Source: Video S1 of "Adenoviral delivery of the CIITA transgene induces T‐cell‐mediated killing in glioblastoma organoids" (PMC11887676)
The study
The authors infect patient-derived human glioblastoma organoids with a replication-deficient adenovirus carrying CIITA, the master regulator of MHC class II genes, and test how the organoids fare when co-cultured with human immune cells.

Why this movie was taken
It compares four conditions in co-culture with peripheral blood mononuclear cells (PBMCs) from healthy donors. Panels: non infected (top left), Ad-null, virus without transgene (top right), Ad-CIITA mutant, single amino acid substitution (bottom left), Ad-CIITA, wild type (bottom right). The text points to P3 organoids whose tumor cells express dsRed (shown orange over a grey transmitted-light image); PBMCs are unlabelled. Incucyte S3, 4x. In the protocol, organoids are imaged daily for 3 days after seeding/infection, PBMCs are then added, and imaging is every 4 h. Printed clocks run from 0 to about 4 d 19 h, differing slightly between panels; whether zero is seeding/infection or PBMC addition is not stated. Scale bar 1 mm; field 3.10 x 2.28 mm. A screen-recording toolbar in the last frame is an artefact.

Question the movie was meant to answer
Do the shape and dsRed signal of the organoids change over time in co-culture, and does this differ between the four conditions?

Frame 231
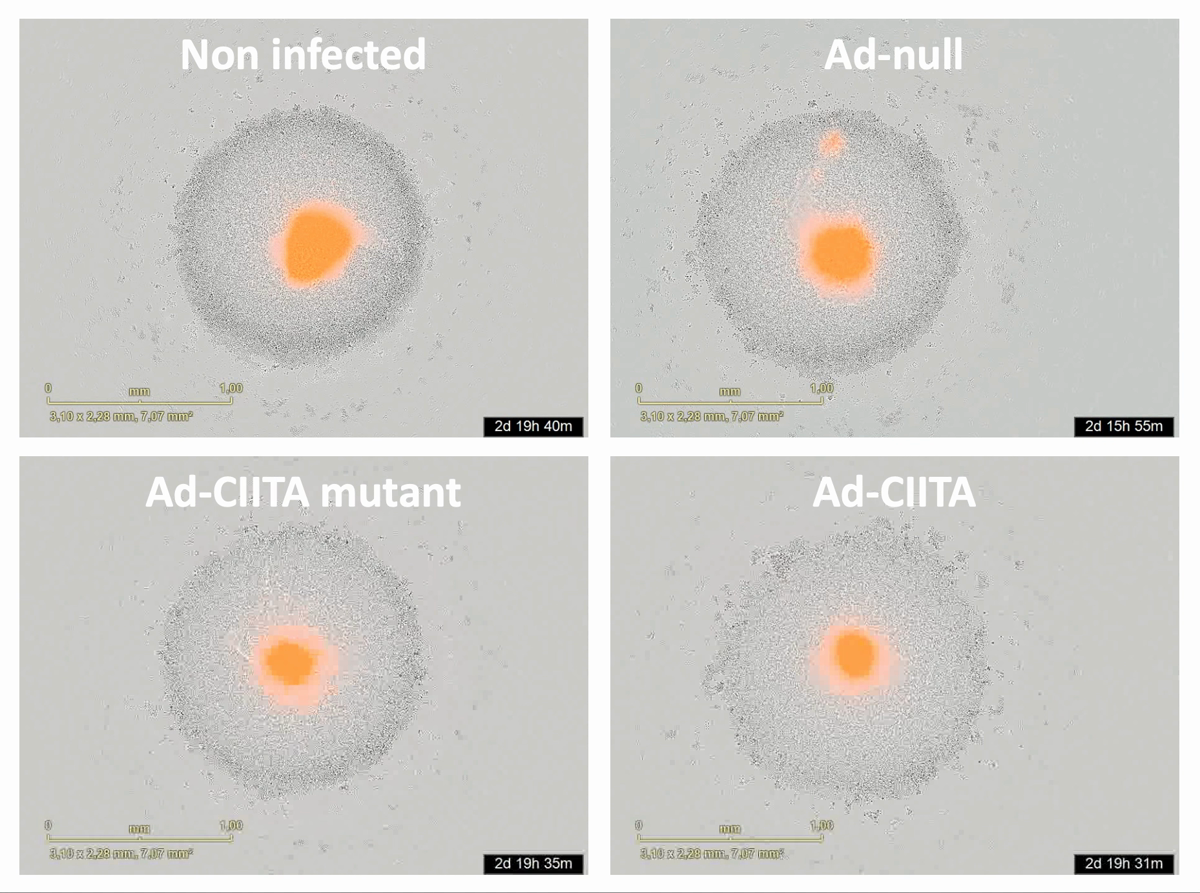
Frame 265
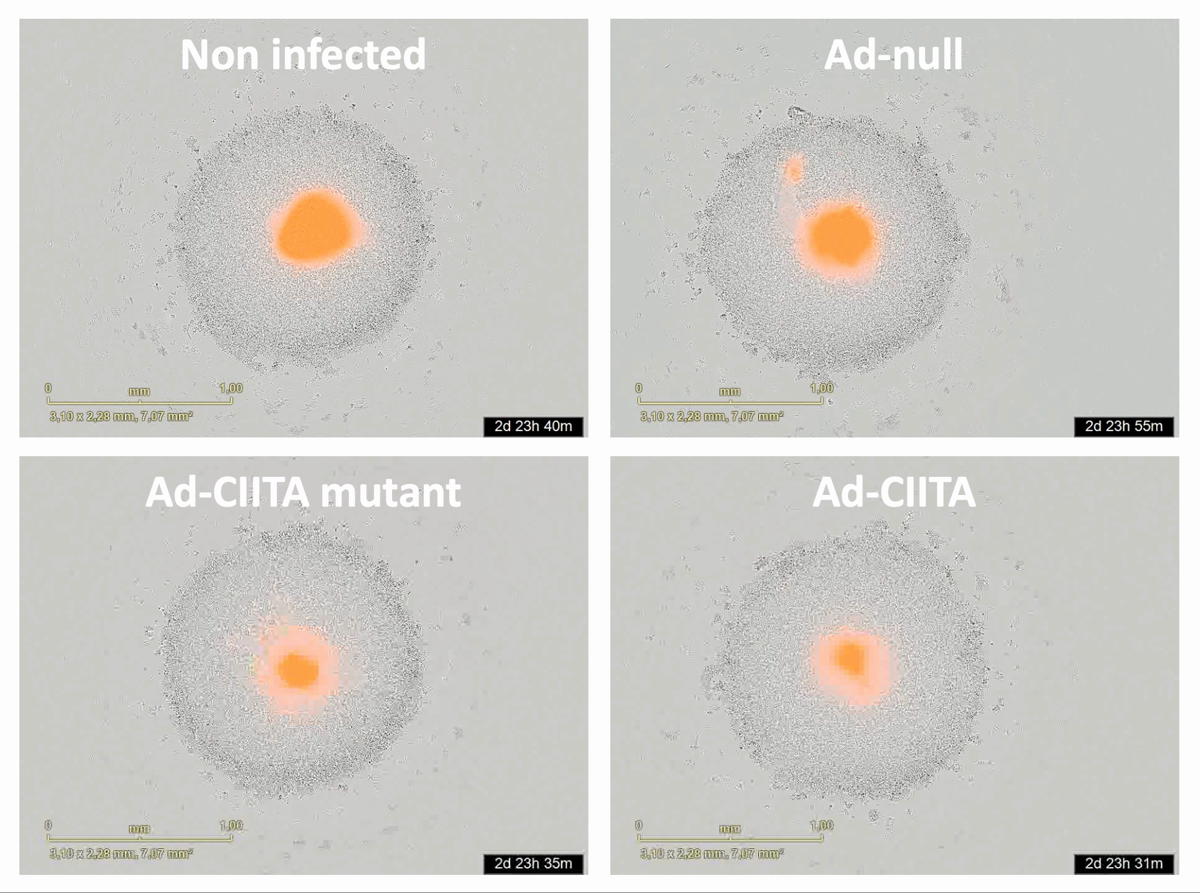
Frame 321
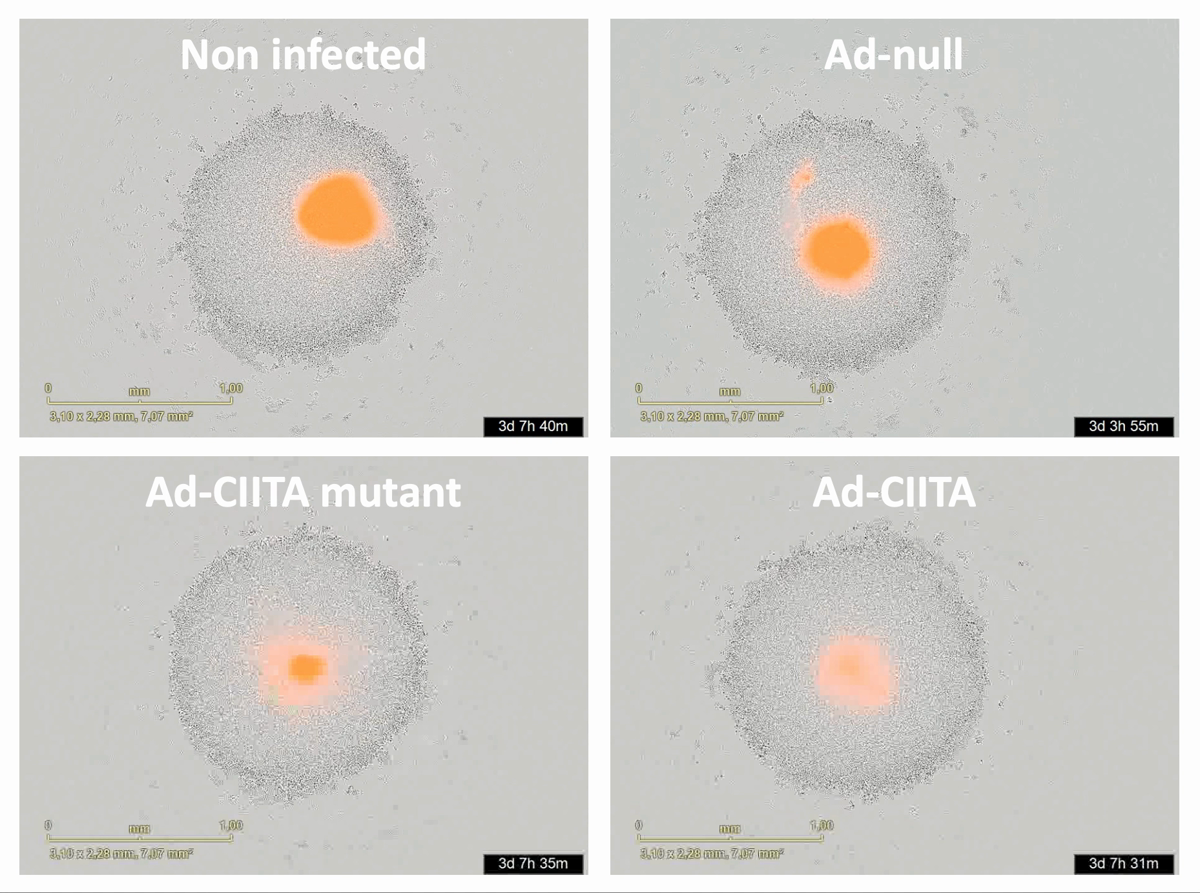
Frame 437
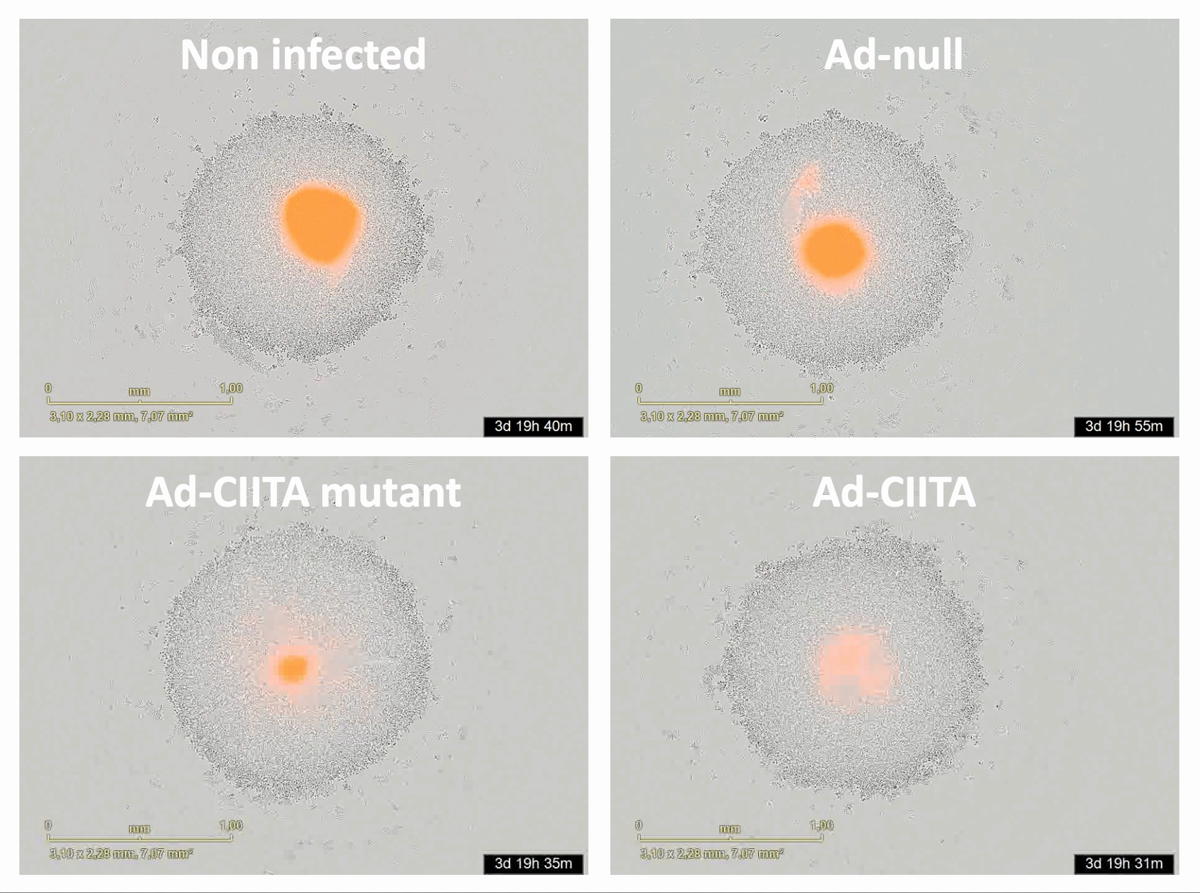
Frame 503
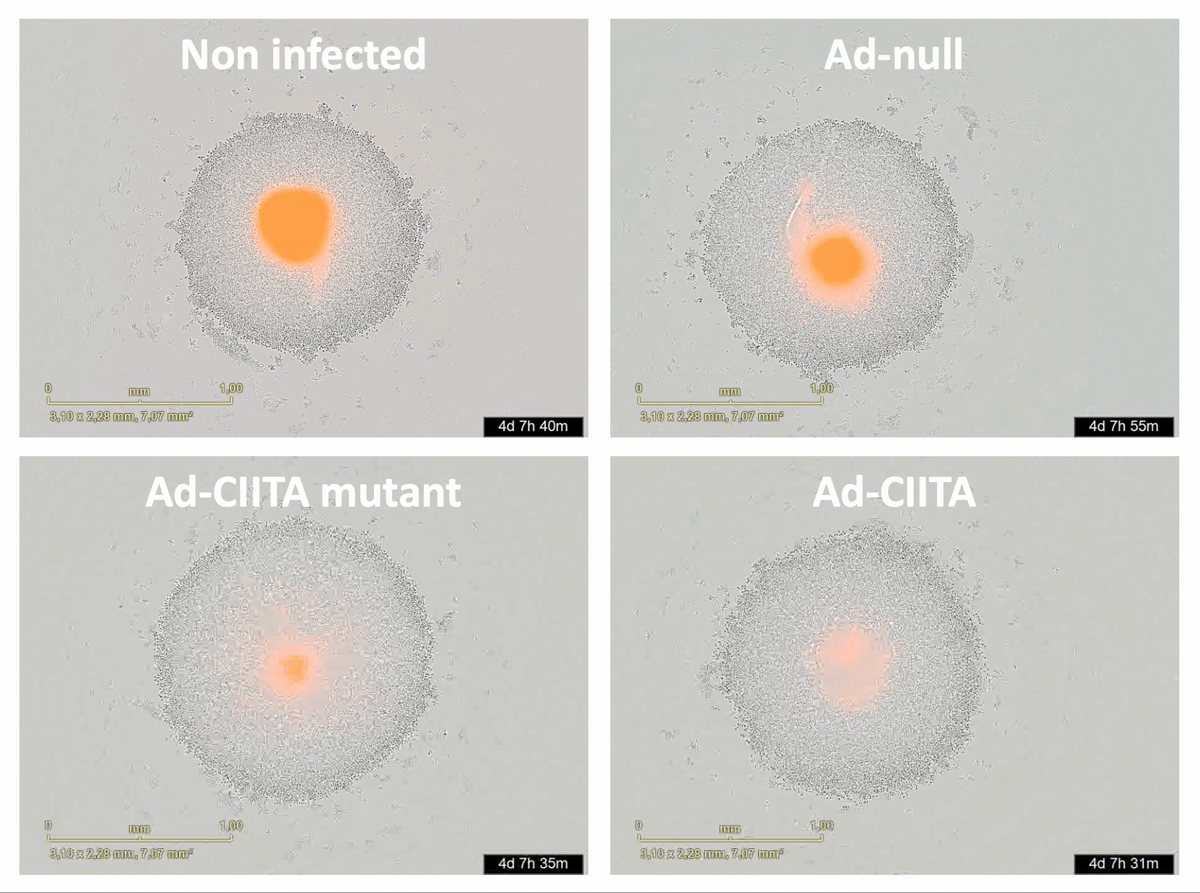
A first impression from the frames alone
The mutant tumor erodes in two phases: fast loss of an outer shell, a slow interval with a small core, then final loss. Seen: the dense core narrows quickly from about 0.32 to 0.22 mm by 16 h of co-culture, changes little between roughly 24 and 40 h (just under 0.2 to about 0.17 mm), then dims away by about 52 to 56 h. Established: viruses often transduce mainly the outer layers of compact spheroids, and a replication-deficient vector cannot spread inward. Inference: the fast phase could be transduced rim cells being removed, and the slow core could be untransduced cells lost later by bystander killing, cytokines or loss of support. If so, wild type losing its whole core would imply efficient bystander killing or deeper transduction. Display saturation may instead create an apparent plateau.

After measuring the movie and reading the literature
Mutant-infected tumour's bright centre shrinks fast, then slowly
In one of one filmed tumour organoids carrying the mutant gene, the bright centre shrinks quickly for about half a day after immune cells arrive and then about six times more slowly for a day before fading, but why is untested, and the paper's own figures show similar slowing and a similar leftover centre with the normal gene.

Untested first: the movie cannot show why the centre persists. It has no marker for infection, T cells or death, no raw intensities, and one organoid per condition.

What is seen (1 of 1 mutant organoid): the bright dsRed core is 0.333 mm wide 8 h after immune cells appear, 0.230 mm at 16 h, 0.191 mm at 24 h and 0.158 mm at 40 h, so about 13 um/h and then about 2 um/h. Thresholds 90-150 agree; the break is weaker at 75. The same measurement shows growth in the non-infected organoid, near stability with Ad-null, and in wild type an equally fast start that accelerates, leaving almost no core at 24 h.

Several results narrow the description. A smoothly slowing curve fits nearly as well as two phases. The outer outline stays near 0.5 mm to 28 h while the interior dims, so removal of a shell is not seen; part of that halo appears in all four panels when PBMCs arrive. The core is saturated to about 40 h, which sets the timing of its final loss. Saturation with constant-rate fading does not create the slow interval, and at equal core width the mutant's glow is more peaked than wild type's. Wild type slows too, in brightness: its peak drops from 183 to 92 between 16 and 28 h, then only to 73 by 44 h.

The proposed rim-only infection is poorly supported. Virus is added to single cells during seeding. Wild-type sections stain patchily well inside. Transwells abolish killing for both transgenes; TNF-R and FasL blocking does not change wild-type killing. It is not excluded: infection depth was never shown for the mutant, and adenovirus given during aggregation was rim-confined in KP4 spheroids (PMC13194710).

The paper already displays most of this. Mutant dsRed falls steeply, then slowly after about 24 h of co-culture (Fig. 4B). Wild type does likewise in Figs 5D and 6B, and the Fig. 5D wild-type picture keeps a small core, as does the CD4+ mutant picture. The text reports only end points. A leftover centre is therefore not specific to the mutant.

Best reading, inferred: contact killing slows as accessible or strongly expressing targets are used up, sometimes leaving a compact remnant. What remains new is the core-width time course of one organoid. Raw red images of all replicates, with a depth stain for CIITA at PBMC addition, would test the cause.

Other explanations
1. Rim-only transduction, untransduced core lost by bystander effects (first reader), about 8%. The needed test, infection depth in the mutant at PBMC addition, cannot be run here. Against: virus is added during seeding of single cells (Methods 2.5-2.6), although Fig. 4A draws virus meeting an aggregate; wild-type sections at 72 h stain for HLA-DR, patchily, well inside (MOI 50, not 75); 58% positive by flow; no killing across transwells for mutant or wild type; TNF-R and FasL blocking do not alter wild-type killing (mutant not tested). For: patchy staining and 42% negative cells; PMC13194710 found rim-confined adenovirus when infection coincided with aggregation; the mutant makes no HLA-DR, so its depth is unknown.
2. Pure display artefact, about 10%. For: saturation, blocky colour compression, weaker break at threshold 75. Against: 90-150 agree; constant-rate simulation gives the opposite curve.
3. Compact centre hard for T cells to enter, about 35% (a form of the best explanation). For: H&E of non-infected, Ad-null and Ad-CIITA shows a dense middle; Fig. 5D wild-type core. Against: mutant H&E looks uniform; the filmed wild type, with a dense middle in H&E, collapses straight through.
4. Survivors or debris pooling in the U-bottom well, about 15%. For: U-bottom plates. Against: core stays 0.09-0.15 mm from the estimated PBMC-disc centre with no clear trend (rough segmentation).
Rivals 3 and 4 overlap the best explanation, so percentages do not sum to 100.

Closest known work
Nearest: PMC11887676 (source, opened). Same experiment; slowing total dsRed plotted and residual cores pictured. Left as new: only the core-width time course of one mutant organoid.
PMC13194710 (opened in part): adenovirus confined to the rim of KP4 spheroids when given as they form, more uniform when infection precedes formation; no immune cells, no killing kinetics.
PMC4422268 (opened in part): NK cells destroy tumour spheroids more slowly than monolayers, with a residual solid spheroid separable from peripheral cells; other effector, no core-width time course in passages read.
PMC9166723 (opened in part): T cells accumulate cooperatively and fragment B16 spheroids; accelerating recruitment, no slow core in passages read.
PMC6417026 (opened in part): allogeneic T and NK cells infiltrate and destroy colon spheroids by 48 h; no slow core in passages read.
PMC8771540 (opened in part): T-cell engager killing of colon spheroids filmed, low bystander killing; no slow core in passages read.
PMC11967296 (not opened, abstract opening only): bystander eradication of HER2-negative clusters through IFN-gamma and TNF.

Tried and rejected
Constant-rate fading of a clipped sphere as cause of the slow interval: rejected by simulation. One lucky threshold: rejected for 90-150, weaker at 75. Core drifting to the well centre: no trend. Distinct third phase of killing: not supported. Slow remnant as a mutant-only feature: dropped after Fig. 5D. Total display signal as cell number: not trusted, because it rises late in Ad-null while the paper's Ad-null mean falls. A check failed and was rerun as a check.

